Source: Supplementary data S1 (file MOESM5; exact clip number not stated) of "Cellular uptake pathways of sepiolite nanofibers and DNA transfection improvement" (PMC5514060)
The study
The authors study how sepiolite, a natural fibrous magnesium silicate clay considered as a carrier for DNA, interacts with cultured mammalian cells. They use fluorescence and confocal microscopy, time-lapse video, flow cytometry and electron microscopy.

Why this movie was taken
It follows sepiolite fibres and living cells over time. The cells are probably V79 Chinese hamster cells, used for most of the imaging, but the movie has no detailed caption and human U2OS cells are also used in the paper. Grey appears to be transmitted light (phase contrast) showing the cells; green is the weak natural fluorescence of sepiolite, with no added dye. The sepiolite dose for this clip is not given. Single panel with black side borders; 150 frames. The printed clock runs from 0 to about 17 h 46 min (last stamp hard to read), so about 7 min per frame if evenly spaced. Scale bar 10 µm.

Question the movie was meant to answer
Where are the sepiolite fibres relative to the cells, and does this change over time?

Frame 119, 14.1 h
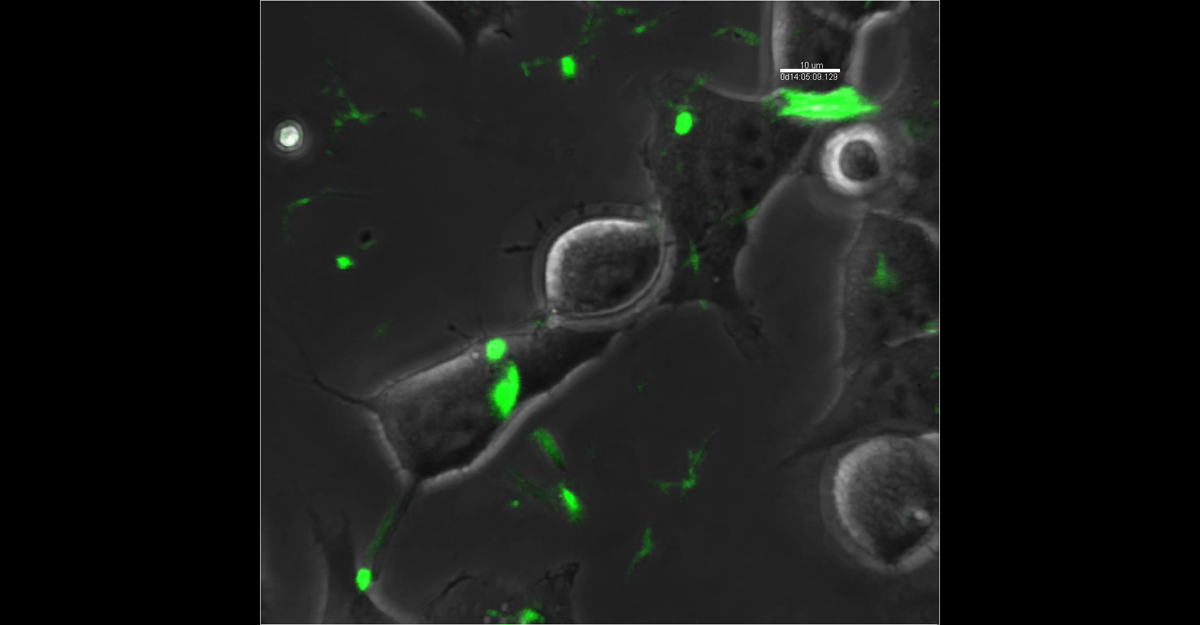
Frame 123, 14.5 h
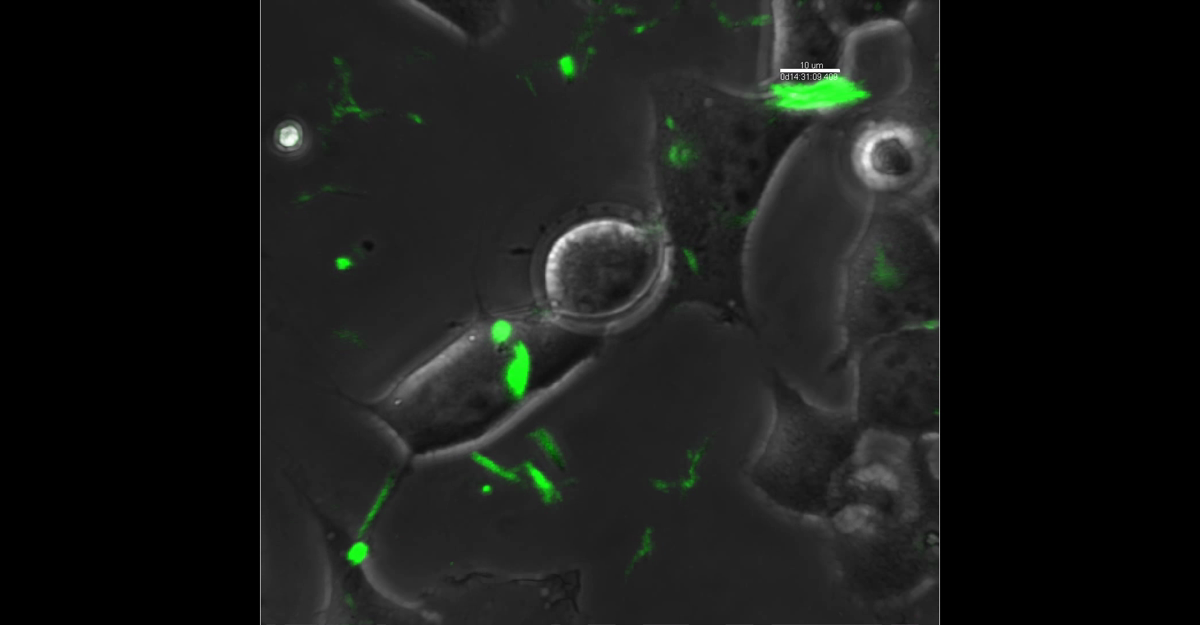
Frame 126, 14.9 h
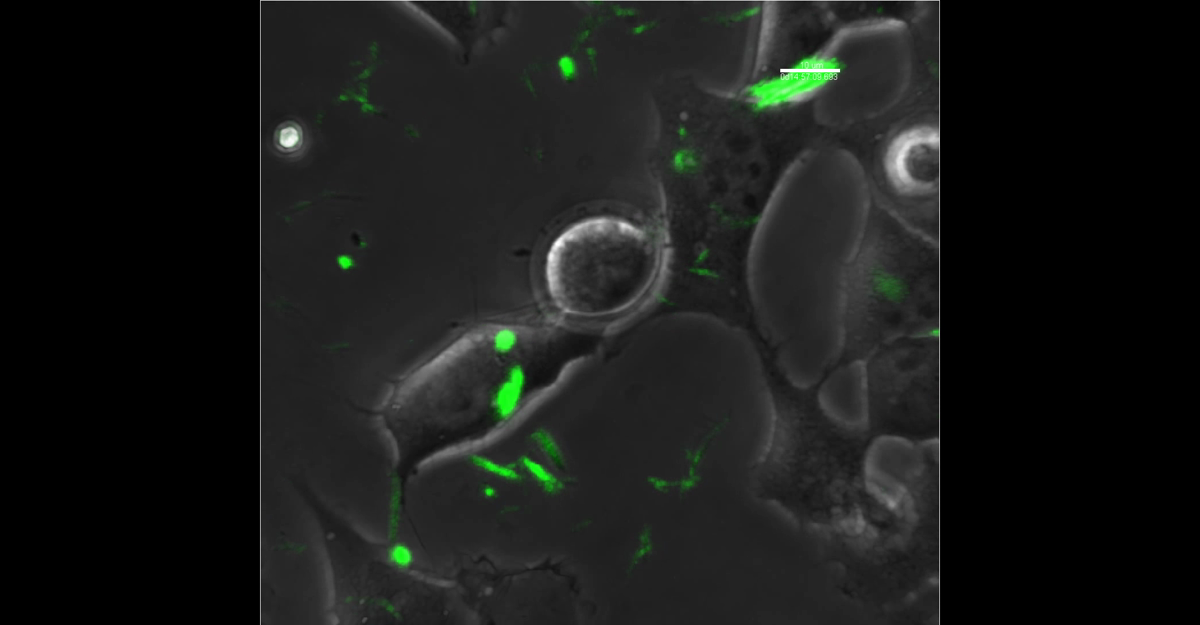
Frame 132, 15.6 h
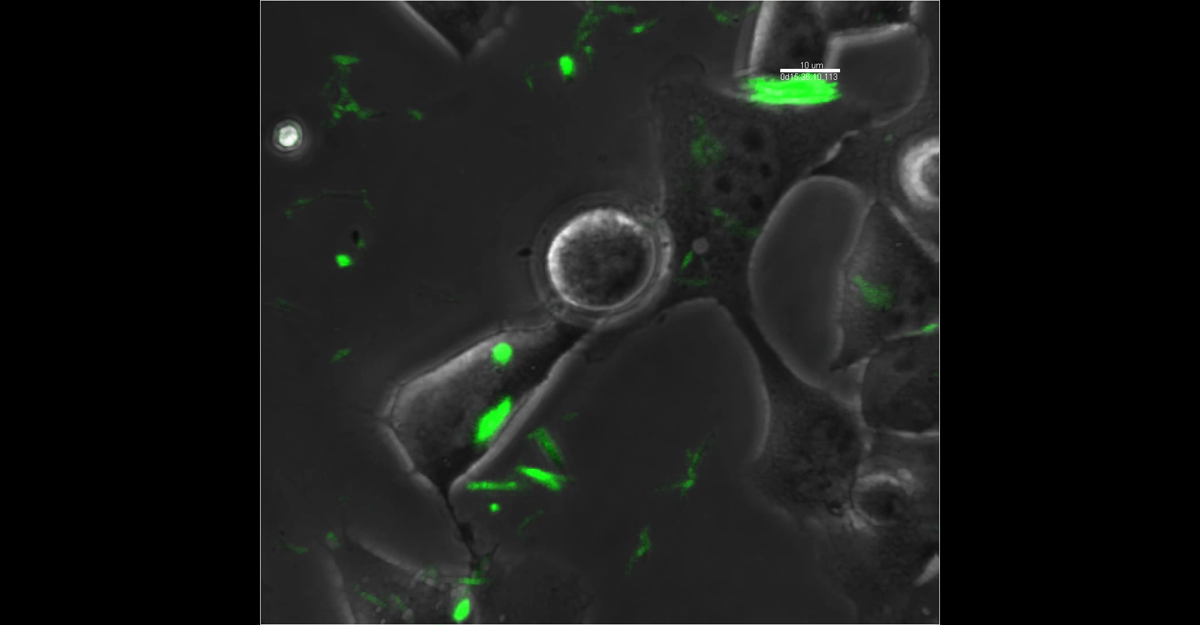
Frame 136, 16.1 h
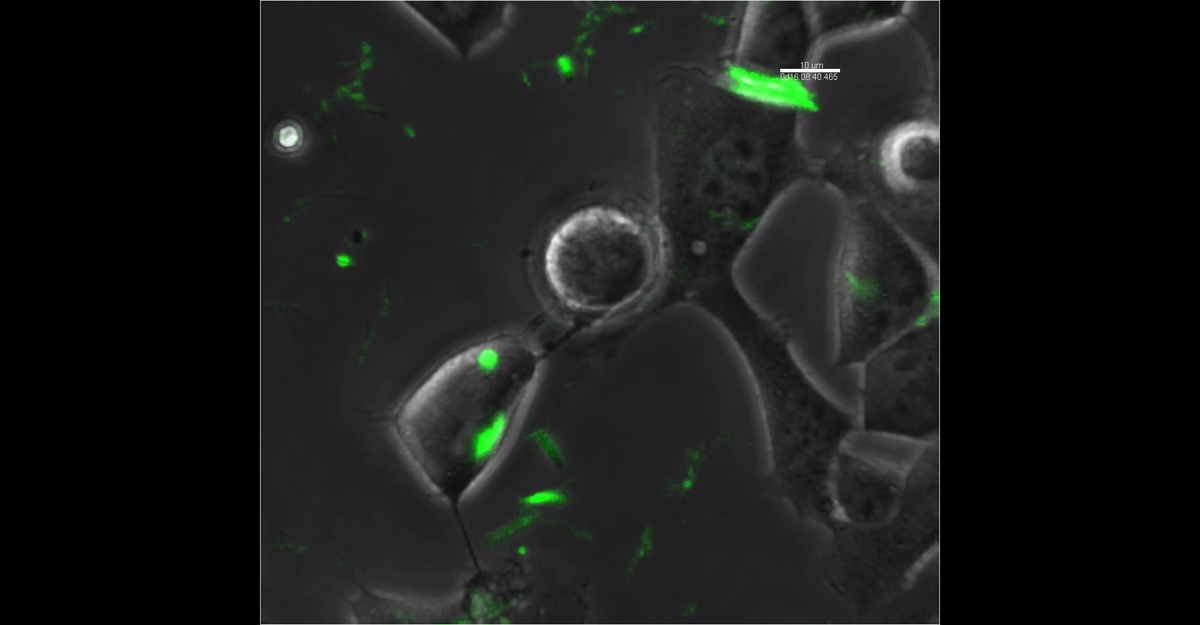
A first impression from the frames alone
Two bare-ground fibres shift together toward the neighbour and then rotate in parallel, with no visible cell touching them. Seen: after lying almost still for hours, two bright fibres lie about 6-8 µm nearer the neighbour at 14.5 h than at 13.7 h. A third dim fibre a few micrometres away keeps its place. From 14.9 to 16.1 h both shifted fibres turn in the same sense, from sloping toward horizontal and beyond. Inference: a common unseen support could move them, such as a very thin lamella, retraction fibres, or matrix under tension from the contracting cell. If so, cell influence reaches beyond the visible edge, and 'bare ground' is not a fully cell-free reference. Local medium flow is possible, but the unmoved third fibre makes it less simple.

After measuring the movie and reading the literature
A passing cell disturbs a tethered fibre group
In one event, a cell reached and pulled apart a group of linked clay fibres about 15 minutes before the rest jumped several micrometres beside another cell, so the jump probably follows from that visible contact, although nothing was seen touching the fibres at the jump itself.

What cannot be settled comes first: this is one event, without a membrane or matrix label, and the decisive step falls between two frames. The cause of the jump is inferred.

The first reader saw, in sampled stills, two fibres shift on apparently bare ground and then turn together, and proposed an unseen lamella or matrix under tension. The shift is real. The bright fibre barely moves for 4.4 h, then jumps 7.2 µm between frames 120 and 121; a rod and a speck also end about 9 µm from their old places. Seven of seven other ground features, including the dim third fibre, moved 0.8 µm or less, so drift and bulk flow fail.

The stills missed a visible contact. A ruffling cell comes in from below at 115-116. At 117-118 a green fibre string joins it to the group, and two pieces then leave the ground. In 117 the rod changes place between the phase and fluorescence captures. A second pickup in the same movie also involves visible contact, so 2 of 2 followed pickups do.

The first reader is right that nothing is seen touching the group at the jump. The last visible link is three frames earlier, the bright fibre first returns to its old place, and the jump goes away from the lower cell. I read this as a loosened group swinging free (75%), not as direct pulling.

The later rotation is a swing that overshoots at 136 and partly returns. The rod's near end lies within 2.1 µm of the neighbour's halo in 14 of 17 fitted frames, and its height follows that margin (Spearman 0.91, n=16; differences 0.86, n=13). Two frames, 133 and 136, go against pushing, and contact is not resolved. The neighbour may push the rod, hold it, or hold it by something unseen.

In the other movies the paired jump was found in 0 of 3. In MOESM2 one tethered block turns away from visible cells, which shows that turning alone does not reveal hidden cell structures, but its angle is noisy and it makes no comparable jump.

The paper reports uptake and transfer and shows projections meeting fibres, not this displacement. Cells pulling fibres and clearing particles are known. The first reader's wider claim, cell influence beyond the visible edge, is not needed, though it is not excluded. The practical lesson is limited: in this clip, fibres lying beside cells were not all fixed, independent references.

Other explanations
(1) Unseen lamella, retraction fibre or matrix pulled by the neighbour. For: the jump is toward the neighbour, the rod is 2.1 µm from its halo at 121, no visible link at that moment, and rod end and margin move together. Against: the dim fibre nearby does not move (0.2 µm), and long quiet ends only when the second cell arrives. Adhesion of the rod to the neighbour's edge would fit the margin data as well as pushing. About 15%.
(2) Local flow or free swing of a loosely anchored group. For: MOESM2 block turns without a visible cell (angle step median 21 deg, 92 detections in 126 frames; the block is squat, so its angle is noisy, and its centroid SD is only about 1.1-1.2 µm). Against as sole cause: onset follows contact. Sufficient alone about 8%; contributing about 35%.
(3) Drift, focus or splice. 7 of 7 features fixed, clock stamps continuous. About 1%.
(4) New fibres replacing removed ones. Pieces look alike before and after, but the rod is faint at 119-120. About 5%.

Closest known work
Nearest opened: PMC6549298 (passages): macrophages capture asbestos with filopodia and pull it in; one cell pulls a shared long fibre from another. Same: cell pulls fibre. Differs: macrophages; no linked fibres left displaced on the ground.
PMC12998087 (passages): a pseudopod takes a fibre tip and pulls it in; single nanowires.
PMC2195451 (passages): migrating cells clear beads, depending on bead attachment.
PMC5691206 (passages): edge cells take up particles and clear the ground.
PMC5514060 (source, opened): same movie; uptake and transfer.
PMC6478854 (search abstract only): force carried through collagen matrix; no such matrix is visible here.
Left as new: only the detail that a linked remainder was displaced after pickup, once.

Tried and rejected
Lower cell top edge by phase texture: clamps at box limit, not used. Rod fit: 17 of 30 frames of 121-150 accepted; others lock onto the bright fibre. Template matching failed on the moved group (0.65-0.77) but works on static features (0.82-0.99). Dim-fibre intensity centroid contaminated in early frames, replaced by a check. My earlier statement that the dim fibre lies closest to the neighbour was never measured and is withdrawn. Drift and bulk flow rejected.

